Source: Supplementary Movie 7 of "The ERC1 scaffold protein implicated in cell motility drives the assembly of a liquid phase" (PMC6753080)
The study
ERC1 (also called ELKS) is a scaffold protein that, with partners such as liprin-α1, is linked to cell migration. The authors express tagged ERC1 in cultured cells and examine the physical nature of its cytoplasmic accumulations, and whether the predicted disordered N-terminal region matters.

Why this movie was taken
It is the full-length ERC1 case in a set of spot-photobleaching (FRAP) movies; the companion movies use ERC1 lacking part or all of the predicted disordered N-terminal region. A live COS7 cell transfected with full-length GFP-ERC1 is imaged by laser scanning confocal microscopy in a central cytoplasmic plane, at 37 °C. The single greyscale channel is GFP-ERC1 fluorescence. A 2 µm diameter spot inside a large GFP-ERC1-positive assembly is bleached with one 0.2 s pulse at 488 nm; the arrow marks the bleach site. One frame every 0.2 s, 24 s in total. No scale bar or clock is visible in the two frames checked.

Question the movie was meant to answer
How does GFP-ERC1 fluorescence in a small bleached spot within a large assembly behave over the seconds after bleaching?

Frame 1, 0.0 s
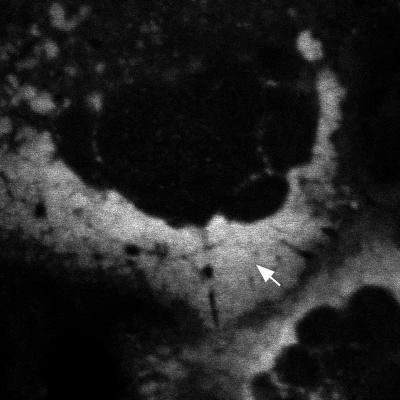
ERC1 is a long, largely coiled-coil scaffold that, in migrating cells, works with liprin-α1 and other partners to organise protein complexes near the cell edge. In this transfected COS7 cell, full-length GFP-ERC1 has built up well beyond such small complexes, probably helped by overexpression. It fills a broad assembly that curves around a large area almost devoid of GFP-ERC1, most likely the nucleus, while separate smaller bodies lie beyond its ends. Within the assembly the protein is dense and fairly even, but round and slit-like gaps interrupt it; these are probably vesicles, mitochondria or other organelles that the scaffold excludes or has grown around. The surrounding cytoplasm is much dimmer in places, so ERC1 is strongly concentrated here.

A static image cannot tell a liquid-like condensate, a gel and a solid aggregate apart. Bleaching a 2 µm spot inside the assembly tests whether molecules move: unbleached GFP-ERC1 will refill the spot if it diffuses or exchanges between binding sites, whereas a locked network will keep the dark mark. Refilling would mostly report movement within the assembly, and would not alone prove phase separation.

At the arrow tip GFP-ERC1 matches its surroundings, with no bleached disc, so this appears to be the pre-bleach state.

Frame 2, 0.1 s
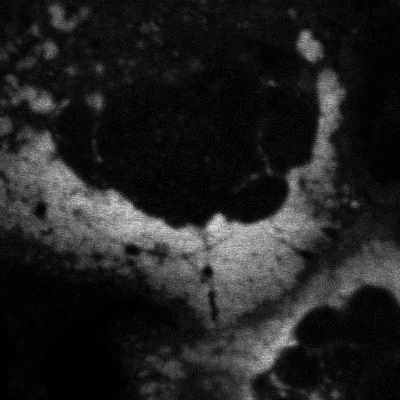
The assembly still holds GFP-ERC1 at an even, high density where the arrow pointed, and no dark disc has appeared, so the bleach has not yet visibly taken effect. The protein's mobility is therefore still untested. An even signal is what either freely moving or locked molecules would give, because exchange between equally fluorescent molecules cannot be seen.

The assembly's border along the probable nucleus and the round gap within it hold their place. The lower part of the nearby slit looks slightly shifted and shorter, which could be an excluded organelle moving or tilting out of the optical plane, but one small change between two frames is too little to show that the surrounding material is fluid. This unbleached state is the baseline for judging any later loss and refilling.

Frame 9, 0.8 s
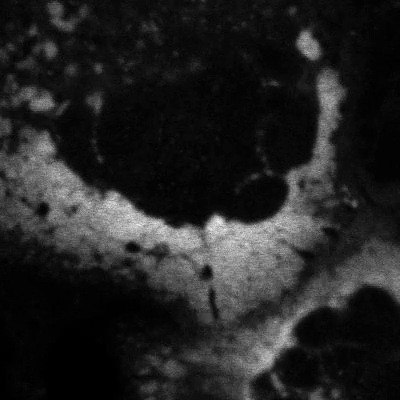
GFP-ERC1 stays densely packed through the assembly, and no bleached disc has formed. The protein's mobility therefore remains untested. Its border along the probable nucleus and the separate bodies beyond its ends hold their outlines, so the assembly keeps its overall shape over this fraction of a second. That says little about its material state, because a viscous liquid could hold its shape this long just as a gel could, even while individual molecules move within it.

The round gap and the slit also persist, as expected if they are organelles that exclude ERC1. The slit bends slightly but has about its original length, so the shortening noted earlier was not lasting. A faint curved seam between the blurred gap and the round gap stands out a little better now; it could be a thin membrane within the scaffold, such as an ER sheet, although it was partly visible before and the difference is close to image noise.

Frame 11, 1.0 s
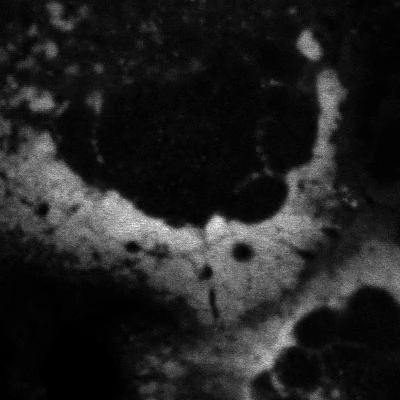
The pulse has now destroyed the GFP fluorescence of ERC1 molecules in a small disc within the assembly, between the round gap and the border with the probable nucleus. The ERC1 itself is presumably still there, so this is a patch of dark molecules and not a hole: the nearby border, the round gap and the slit keep their shapes.

The disc is nearly as dark as the organelle-like gaps, which already limits how fast ERC1 moves. Freely diffusing GFP would cross 2 µm in tens of milliseconds and largely blur the mark during a 0.2 s pulse, so GFP-ERC1 is probably slowed by its size, binding or crowding.

The disc's rim is graded, and the assembly around it looks slightly dimmer. Some bleached molecules may have spread outward during the pulse, but the beam's soft edge and stray bleaching could do the same. Whether neighbours refill the disc is still open.

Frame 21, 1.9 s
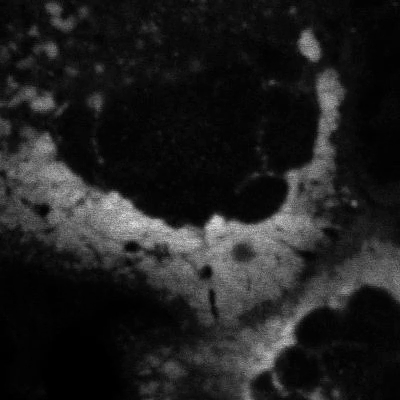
Unbleached GFP-ERC1 is moving into the bleached disc, so at least some of the scaffold is mobile within the assembly. About 0.9 s after the pulse the disc has regained roughly a fifth of its lost signal and stands at a dark grey, brightening step by step. The round gap and the slit stay dark, so this is not a general brightening or a focus shift; those structures continue to exclude ERC1.

The rim has softened only slightly, so lateral mixing from the surrounding assembly is plausible but not yet clearly shown. Molecules arriving from above and below the optical plane, exchange with the cytoplasm, and some GFP returning from a reversible dark state within seconds (PMC4169462) could all contribute. If diffusion did all the work, this early pace would mean roughly 0.1 µm²/s. Soluble proteins in HeLa cytoplasm move at about 18-30 µm²/s (PMC13099567), so ERC1 is slowed at least a hundredfold, as crowding and transient binding would do. The assembly keeps its shape while its molecules rearrange, as a viscous liquid or a dynamic gel could; the immobile fraction is still unknown.

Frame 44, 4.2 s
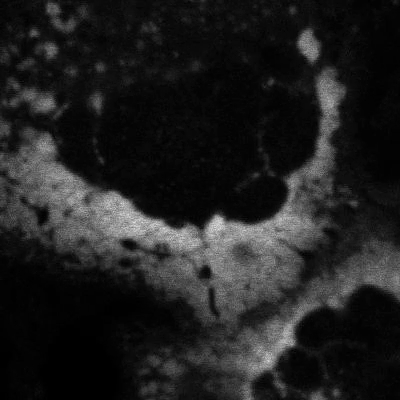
GFP-ERC1 keeps exchanging through the bleached disc, and about 3 s after the pulse it has regained some 40% of the lost signal. The disc is now a soft smudge that fades steadily, each step adding less as the concentration difference between bright and bleached molecules shrinks. A faint deficit has spread just outside the original rim while the centre fills, so bleached molecules are leaving sideways and lateral mixing is part of the recovery. A large share of the scaffold is therefore mobile, but more than half the deficit remains, so a slowly exchanging or immobile share could still be substantial. The surrounding assembly shows no obvious local depletion beyond this, probably because its pool is far larger than the spot.

Meanwhile the border along the probable nucleus stays largely in place, so molecules rearrange without the assembly dispersing. The round gap stays dark beside the refilling disc, while a gap farther along the assembly elongates, a second one darkens next to it, and the slit curves. The scaffold seems to yield around organelles, though tilting through the optical plane could look similar.

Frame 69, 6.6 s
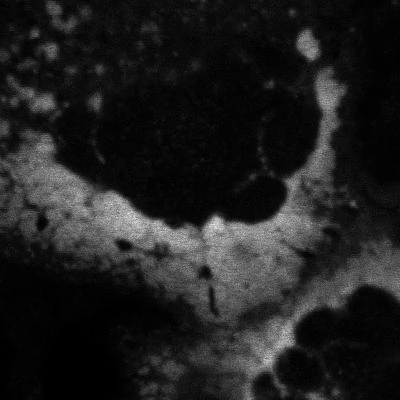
GFP-ERC1 has now replaced about half of the signal lost at the bleach site: half-recovery takes roughly 5.5 s after the pulse. What remains is a shallow, diffuse shadow that the eye easily underrates, because the target was one of the brighter parts of the assembly to begin with. Since the early refilling the pace has dropped. The shadow has also widened less than one freely mixing pool would by now, so part of the scaffold probably exchanges slowly through longer-lived bonds, while bright molecules may also arrive from above and below the plane.

The assembly also accommodates change around the structures it excludes. The lower of two neighbouring gaps farther along it gradually fills with GFP-ERC1 signal, while the upper one shifts slightly. An organelle probably left the optical plane and mobile scaffold now occupies its place, unlike the bleached disc, where bright molecules replaced dark ones. The thin limb of the assembly has begun to narrow below its tip, from about 1.5 to 1.3 µm. The round gap and slit persist, so refilling remains confined to space ERC1 can enter.

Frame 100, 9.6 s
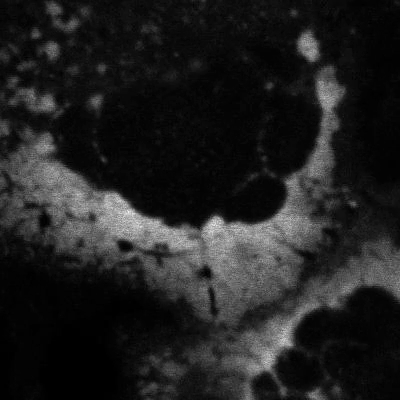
GFP-ERC1 exchange at the bleached spot has reached its slow phase: about 8.5 s after the pulse some 60% of the lost signal is back, only slightly more than 3 s earlier. The shadow fades without getting wider, unlike a single pool spreading by diffusion, so a slowly exchanging or locked share of the scaffold is now a better guess than before, along with exchange in depth.

The clearer activity is among the structures that exclude ERC1. A small gap, first a faint notch near the probable nucleus, moves steadily deeper into the assembly and becomes more distinct, while GFP-ERC1 signal closes behind it. This is probably a vesicle or other organelle carried by motors or drifting, with mobile scaffold yielding around it. Nearby, a thin dark line sharpens and lengthens through a cluster of gaps, perhaps a mitochondrion or ER tubule entering the optical plane. The dense assembly thus seems permeable to organelle movement, although the cell's transport machinery, rather than ERC1, probably drives it. Its main border holds, but the thin limb goes on narrowing below its tip, to about 1.1 µm.

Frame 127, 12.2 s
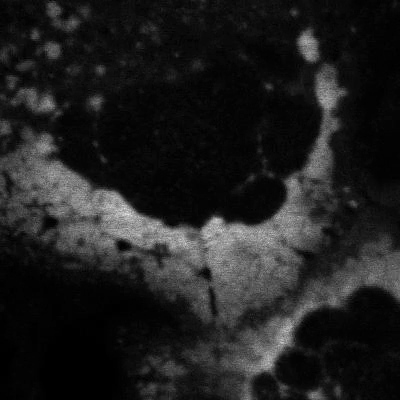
GFP-ERC1 is still exchanging slowly: about 11 s after the pulse roughly two-thirds of the signal lost at the bleach site has returned, leaving a shadow barely above the mottling of the assembly. About a third of the deficit remains, so most of the scaffold has exchanged but a slow or locked share is not small enough to dismiss.

The scaffold closes again where a structure had displaced it. The thin dark line through the gap cluster shortens toward the cluster and fades over about 2 s, leaving a compact cross-shaped gap, while GFP-ERC1 signal occupies its former path. A tubule probably withdrew or tilted out of the optical plane, and mobile ERC1 flowed back or was already lying above and below it. Farther along, another gap changes from rounded to angular. The round gap near the slit becomes slightly more triangular, but both persist, and the border with the probable nucleus holds: the assembly adjusts locally without visibly dispersing.

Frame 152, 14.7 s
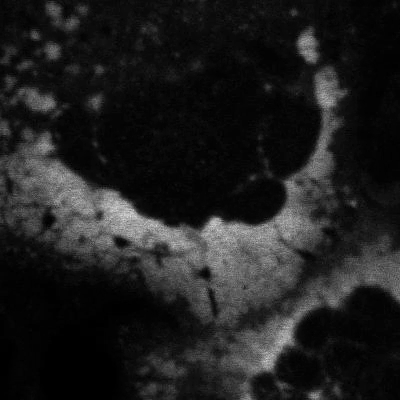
GFP-ERC1 at the bleached spot can hardly be told by eye from the assembly's natural mottling about 13.5 s after the pulse, yet exchange is not complete. The site began clearly brighter than most of the assembly around it and has only come level, so nearly a third of the lost signal is still missing. Recovery is now creeping, which suggests that a mobile majority has mixed while a smaller share exchanges slowly or not at all.

The excluded structures keep changing within that mobile material. A branched gap in the far part of the assembly loses its thin arms and becomes compact, while a dark slit near the opposite end extends inward as a thin line. These are probably tubules or membranes moving or tilting through the optical plane, with ERC1 yielding around them.

Outside the assembly, two touching ERC1 bodies now look like one smoother, elongated body. They may be coalescing, as liquid droplets would, but they have not rounded up, and overlap in depth could look the same.

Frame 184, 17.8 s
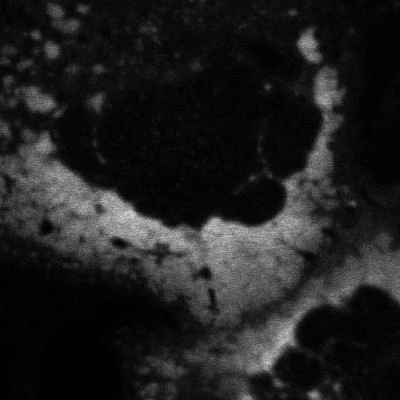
GFP-ERC1 shows no visible disc where the spot was bleached almost 17 s after the pulse, although about 30% of the lost signal has still not returned. The site merely matches its neighbours now, where before it outshone them. A slow or locked share of the scaffold therefore remains likely, without being proven on this time scale.

Excluded structures keep moving through the scaffold. One dark gap drifts about 0.4 µm away from the probable nucleus while a smaller one, some 5 µm off, shifts a similar distance toward it and fades. Such opposed movements argue against whole-cell drift or bulk flow of the assembly, and suggest separate organelles carried by motors or nudged by the cytoskeleton. The compact cross-shaped gap grows arms again, one reaching toward a neighbouring gap that stretches to meet it, probably a membrane tubule returning to the optical plane. The slit becomes shorter and more irregular.

The elongated ERC1 body outside the assembly has not rounded up, so coalescence remains unproven.

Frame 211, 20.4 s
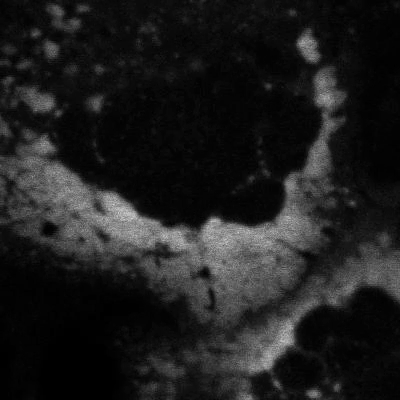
GFP-ERC1 shows no disc returning or lingering where the spot was bleached, and about 19 s after the pulse recovery is creeping at roughly three-quarters, so the new evidence comes from organelle-like structures that exclude ERC1. The dark gap that had stretched toward the cross-shaped gap holds still at first, then slides about 1.5 µm along the assembly in just under 2 s, thinning and fading, and nearly stops. At close to 1 µm/s, this start-and-stop motion suits a membrane organelle pulled by motors along a microtubule, although one end leaving and another entering the optical plane could contribute. GFP-ERC1 signal fills the space behind it, so the scaffold does not keep a cavity there.

The cross-shaped gap stays behind and becomes less regular, while the slit bends into a smooth hook, as a flexible tubule might. The round gap near it hardly moves, so the assembly is not flowing as one mass. The limb's neck narrows again, to about 0.8 µm.

Beaded ERC1-containing strands cross the large dark area and border a rounded compartment, so part of that area may be a vacuole and not nucleus.

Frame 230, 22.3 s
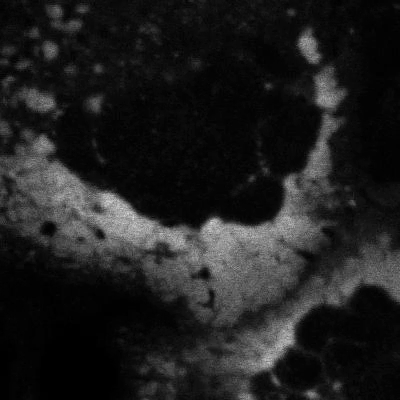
GFP-ERC1 barely changes at the bleach site: about 21 s after the pulse roughly three-quarters of the lost signal is back, little more than 2 s earlier, so the spot adds nothing new on mobility. The clearer change in the assembly's shape is in its thin limb, whose neck below the tip dims as well as narrows, leaving only a weak bridge of ERC1 to the end lobe. That could be pinching or squeezing, or the bridge leaving the optical plane. The main border by the probable nucleus holds.

The scaffold still gives way to the structures it excludes. The hooked slit grows a foot at its lower end over about a second, turning toward the outer edge of the assembly while its upright part stays put. A fixed crack would not be expected to bend and branch sideways like this; a flexible membrane tubule or thin mitochondrion, pulled at its tip or tilting into the optical plane, probably would. The round gap beside it, now roughly triangular, hardly moves, so this is local remodelling and not flow of the whole assembly. Farther along, one gap near the probable nucleus fades while its neighbour becomes darker and more compact, which could be two organelles changing depth independently.

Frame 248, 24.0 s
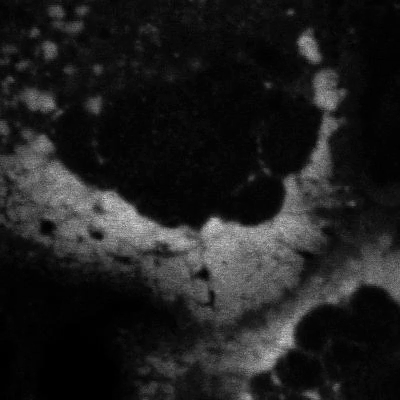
Full-length GFP-ERC1 ends the movie with no visible mark at the bleach site, but with only about three-quarters of the lost signal regained some 23 s after the pulse. Most of the scaffold is therefore mobile, while the rest exchanges more slowly or is locked, as in a viscous condensate with mixed bond lifetimes or a dynamic gel. A wholly solid, stable aggregate is unlikely, but internal mixing alone does not establish phase separation. Whether the disordered N-terminal region sets this mobility needs the truncated proteins.

Structures that exclude ERC1 keep remodelling to the end. The cross-shaped gap loses its lower arm as its horizontal arm lengthens toward the slit, probably a tubule bending or tilting into the optical plane. Farther along, an oblique gap turns and broadens parallel to the assembly. The hooked slit keeps its foot, so its branching was not flicker.

The assembly's main border has barely changed, but its thin limb is down to a neck of about 0.6 µm, and the end lobe beyond it becomes more rounded at its tip. This could be liquid-like relaxation or a change in depth.

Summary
ERC1 is a scaffold protein, here concentrated in a dense, probably overexpression-assisted assembly around a largely empty area, likely nucleus plus vacuoles. Before bleaching (0.0-0.8 s), GFP-ERC1 is dense and fairly even at the target site. By 1.0 s the pulse has left a disc of bleached molecules. Unbleached ERC1 restores about a fifth of the lost signal by 1.9 s, 40% by 4.2 s, half by 6.6 s, 60% by 9.6 s, 70% by 17.8 s and three-quarters by 24.0 s. The disc is hard to see from about 14.7 s on, but only because the target began brighter than its surroundings. The mark widens a little at first, then fades at nearly constant width, so in-plane diffusion of one pool does not explain everything; binding-limited exchange, supply from above and below, and a slow or locked share probably contribute.

Meanwhile the main border by the probable nucleus holds, while gaps slide, bend and fade and GFP-ERC1 signal closes behind them. The thin limb of the assembly narrows to a weak bridge. The scaffold thus persists while most of its molecules move, as in a viscous condensate or a gel with short-lived bonds.

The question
GFP-ERC1 fluorescence returns within seconds, then ever more slowly, and is still incomplete when the movie ends. Half of the lost signal is back about 5.5 s after the pulse and about three-quarters after 23 s, corrected for fading of the surrounding assembly and assuming the display is linear. The 0.0 and 1.0 s frames give baseline and bleach; 1.9, 4.2 and 6.6 s show the main refilling; 9.6 to 24.0 s show the slow tail. Simple diffusion would need about 0.04-0.07 µm²/s, hundreds of times slower than soluble proteins in HeLa cytoplasm (18-30 µm²/s; PMC13099567). Most ERC1 here is mobile and a wholly solid aggregate is unlikely; up to a quarter may be slow or immobile, and the movie is too short to separate these.

In the companion movies, measured the same way, ERC1 lacking part of the N-terminal region (Δ51) regains half in about 3 s and about 85% by the end, and ERC1Δ147 regains half in about 1 s and essentially all by about 10 s. In these single cells the disordered region therefore goes with slower exchange, as if it adds bonds within the assembly. One cell each, with possibly different expression and assembly shape, cannot prove that, and none of this alone establishes phase separation.

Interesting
1. The thin limb of the assembly narrows below its tip, from about 1.7 µm at the start to 1.1 µm by 9.6 s, pauses until 17.8 s, then shrinks and dims to about 0.6 µm by 24.0 s, almost separating a two-lobed end. This could be surface-tension-driven pinching, or squeezing by a neighbouring compartment. Another movie of the paper shows a small ERC1 body splitting in two. The narrowing is clear, the cause uncertain. Volume imaging would exclude depth changes; depolymerising actin or microtubules would test cytoskeletal force.

2. A dark gap travels through the assembly, drifting at about 0.1 µm/s until 18.3 s, then covering about 1.5 µm in just under 2 s, and probably ends as the compact gap at 24.0 s. Scaled by the bleached disc, its path is roughly 4 µm and its net shift about 3.5 µm. Motor-driven organelle movement through the scaffold is plausible; I am moderately sure. Mitochondrial, ER and lysosomal markers with nocodazole would test it.

3. Beaded ERC1-containing strands divide the dark area and border rounded compartments, and a neighbouring region contains similar ones. They may be thin cytoplasm between nucleus and vacuoles, perhaps an overexpression or stress effect. Confidence is low; DNA and membrane dyes across expression levels would test this.

